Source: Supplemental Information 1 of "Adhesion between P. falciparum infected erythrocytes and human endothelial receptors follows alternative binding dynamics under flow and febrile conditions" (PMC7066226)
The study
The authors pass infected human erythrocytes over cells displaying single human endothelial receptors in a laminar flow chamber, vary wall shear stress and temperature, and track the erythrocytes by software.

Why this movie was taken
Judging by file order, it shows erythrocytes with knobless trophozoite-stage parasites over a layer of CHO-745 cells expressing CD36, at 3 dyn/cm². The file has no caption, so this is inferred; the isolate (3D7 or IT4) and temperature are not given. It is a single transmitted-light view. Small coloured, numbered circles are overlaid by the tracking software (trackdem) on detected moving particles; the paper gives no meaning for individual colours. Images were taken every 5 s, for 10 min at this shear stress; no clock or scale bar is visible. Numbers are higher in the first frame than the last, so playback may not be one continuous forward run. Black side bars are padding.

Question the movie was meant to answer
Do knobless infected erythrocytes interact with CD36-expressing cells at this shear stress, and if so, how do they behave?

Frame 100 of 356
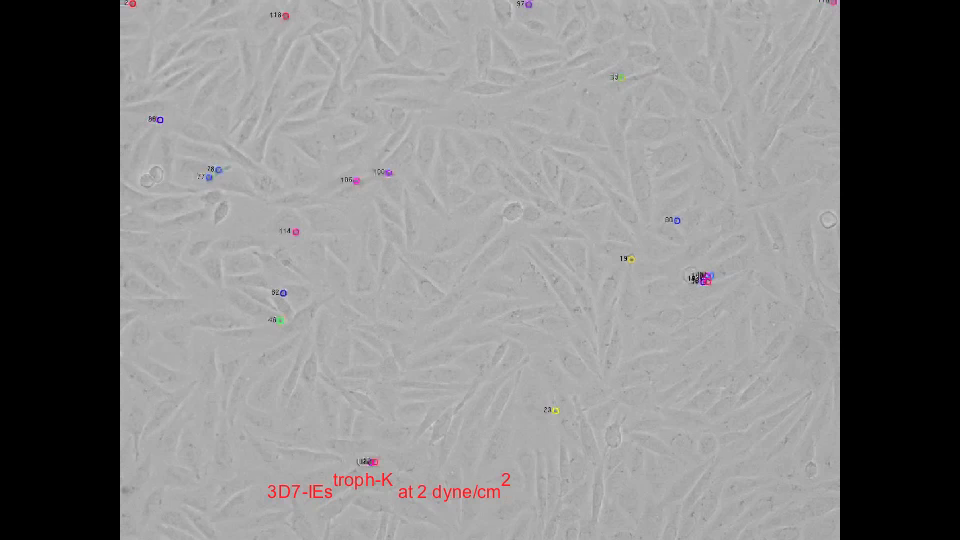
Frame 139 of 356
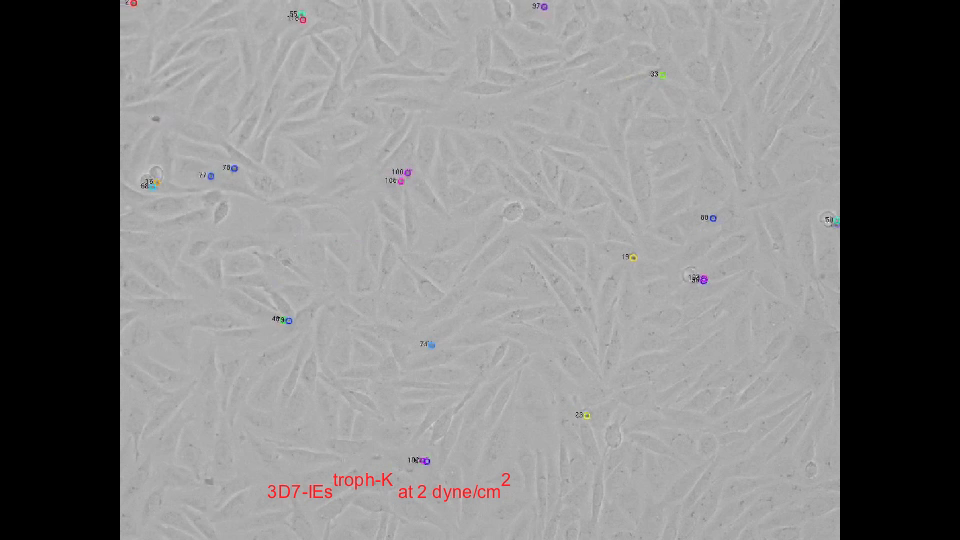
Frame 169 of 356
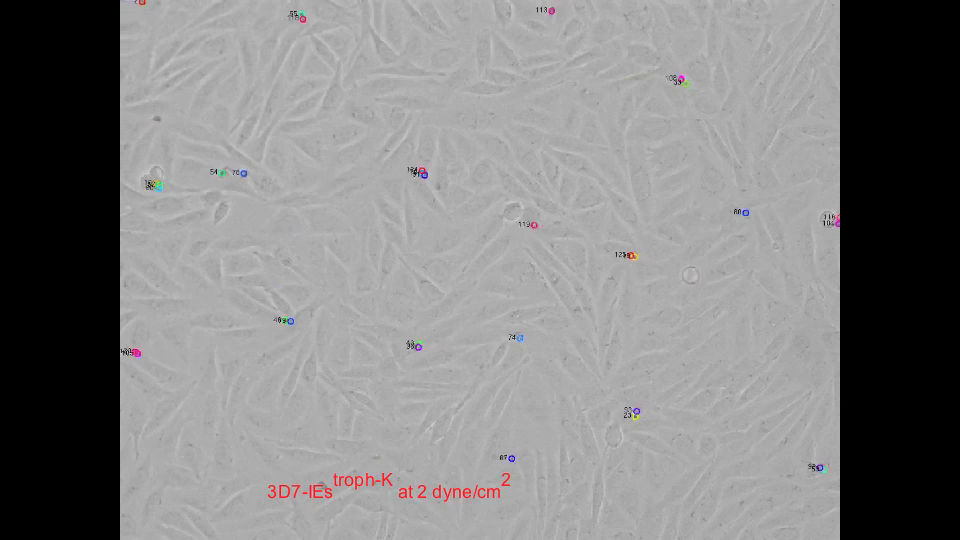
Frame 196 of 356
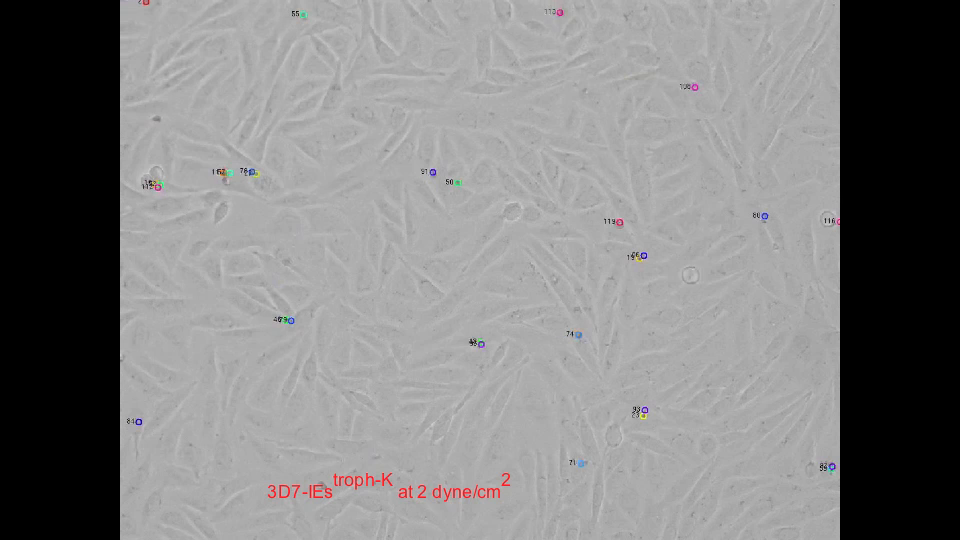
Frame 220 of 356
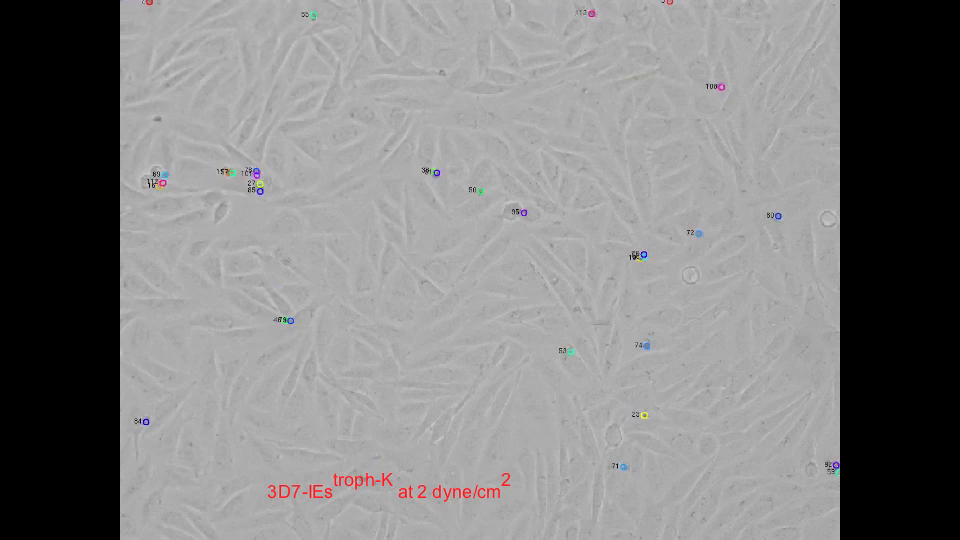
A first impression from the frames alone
One erythrocyte creeps in, nearly stops for minutes, loosens gradually, jumps in the shared surge, then speeds up and turns. Seen: this dark cell advances over frames 71-112, then moves well under one diameter from about frame 142 to 241. Slow advance resumes over frames 241-299. It jumps by about one diameter around frames 299-304, during the shared surge, and moves faster after frame 337. What is very probably the same cell then shows its crescent swinging round over frames 346-355. Inference: one cell passes through creep, near arrest and release, so these are states of a cell and not fixed cell classes. The gradual loosening before the jump does not look like simultaneous rupture of all bonds. It would fit stepwise loss from a small PfEMP1-CD36 cluster, receptors dragged through a fluid CHO membrane, or slow escape around a CHO edge. The held phase is far slower than the creep of most cells and may be a distinct mode. If playback is reversed, the same record shows progressive arrest.

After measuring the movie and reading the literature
Rolling malaria-infected cell stalls for minutes, then resumes
In one flow-chamber movie, a malaria-infected red blood cell rolling over CD36-bearing cells nearly stopped for about two minutes, crept forward again and then left in jumps, as about twenty other tracked cells in three movies also did in various ways.

What cannot be tested comes first. There are no raw images, no faster imaging and no CD36-negative layer, so nothing here identifies why the cell stopped or let go.

What is seen is one cell with a clear course. After removing triplicate frames (119 images) and finding no layer drift, a kymograph shows one continuous body entering, slowing, holding and leaving. It arrives as tracker number 90, becomes 46 near frame 92, creeps about 4 px, and stays within marker rounding for about two minutes, frames 161-233. It then creeps 8 px in 110 s, jumps 7-8 px in one image (302-305), pauses, jumps 10 px (338-341), and leaves while its crescent changes orientation. The movie is labelled 2 dyn/cm², not 3.

Several measurements went against the first reading. The jump is not a shared surge: 4 of 21 tracks moved 5 px or more at that step. The marks 46 and 79 are probably two detections on one cell, though a touching pair is possible. Drift inside the hold fell, from 1.8 px in the first half to 0.6 px in the second, so the loosening starts after the hold and does not build up through it.

Is the event special? I compared all tracks in three CD36 movies that held for at least 100 s and then travelled: 2 here, 11 with knobby trophozoites, 9 with schizonts. Kymographs of all 22 were inspected; most are clean single bands, one is a cluster. Ten crept at least 5 px before their first large step, six never took one, and six crept less than that. Drift increased in the second half of the hold in 11 of 22, no better than chance. The other holding cell in this movie also seems to stall a second time. So holding, creeping and jumping are ordinary here, and the idea that one cell passes through several states, not fixed classes, is supported for the CD36 movies counted. Bond loss, receptor dragging and trapping at the nearby CHO junction cannot be told apart.

The paper reports flipping, and rolling cells that stop at lower shear. Figs 1-4 and MOESM5 were viewed; they average over tracks, and velocity excludes cells travelling under 50 µm, so slow cells like this one are likely to be hidden. The nearest opened paper, PMC6269544, already shows flipping with velocity peaks and alternating contact; PMC3665641 shows bistable adhesion to CD36. What remains new is a descriptive trace of a long dwell: a new case of a known kind.

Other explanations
(a) Progressive bond loss from a PfEMP1-CD36 cluster, or CD36 dragged in the CHO membrane: the 8 px creep before the jump fits; against it, no progressive drift during the hold (this cell 1.8 then 0.6 px; 11 of 22 tracks overall). Untested directly; about 10% as the dominant cause. (b) Physical trapping by the CHO junction: location fits, n = 1 site, no second cell followed through it; holds elsewhere were not tested for junctions. About 30%, overlapping with the best explanation. (c) Marker artefact or different bodies sharing the track: refuted for the main course by the continuous band; 1-2 px jitter and the 46/79 merging remain; below 10%. (d) Two touching cells: two marks between frames 104 and 311, one before and after; 20%. (e) Reversed playback: cells accumulate, and numbering also runs high to low in MOESM2 and MOESM3; about 5%. (f) Flow surge as the trigger: no population-wide step; pump record not available.

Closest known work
PMC6269544 (passages opened) is nearest: single-cell velocity traces on CD36-bearing HDMEC; trophozoites flip with oscillating velocity, alternate tight and loose contact, and show sharp velocity peaks. Same kind of intermittency; differs in endothelium, 0.03 Pa, and no minutes-long hold in the passages read. What is left as new is only the length of the dwell and a descriptive trace. PMC7066226 (opened): same movie; says rolling cells may stop, at lower shear. PMC3665641 (passages opened): adhesion to CD36 is bistable with hysteresis, shown by shear ramps and not by one cell at constant shear. PMC3060092 and PMC5052687 were seen in search only.

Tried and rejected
Stage drift, repeated frames taken for pauses, fixed layer feature, shared surge, reversed playback. Progressive loosening within holds: tested over 22 tracks and not found. My earlier view that gradual acceleration is this cell's fresh element is withdrawn: gradual exit is the common case. My earlier creep speed (1.5-2 µm/min) was too low; it is about 3.5. The first tracking pass counted burned-in text as static tracks, and four text tracks remained for MOESM2; removed in a check, the 22 unchanged. Sub-pixel testing of creep against small steps failed: rings cover the cell and positions are good to 1-2 px. The method recovers cells that visibly move (57 tracks of 8 px or more in main).

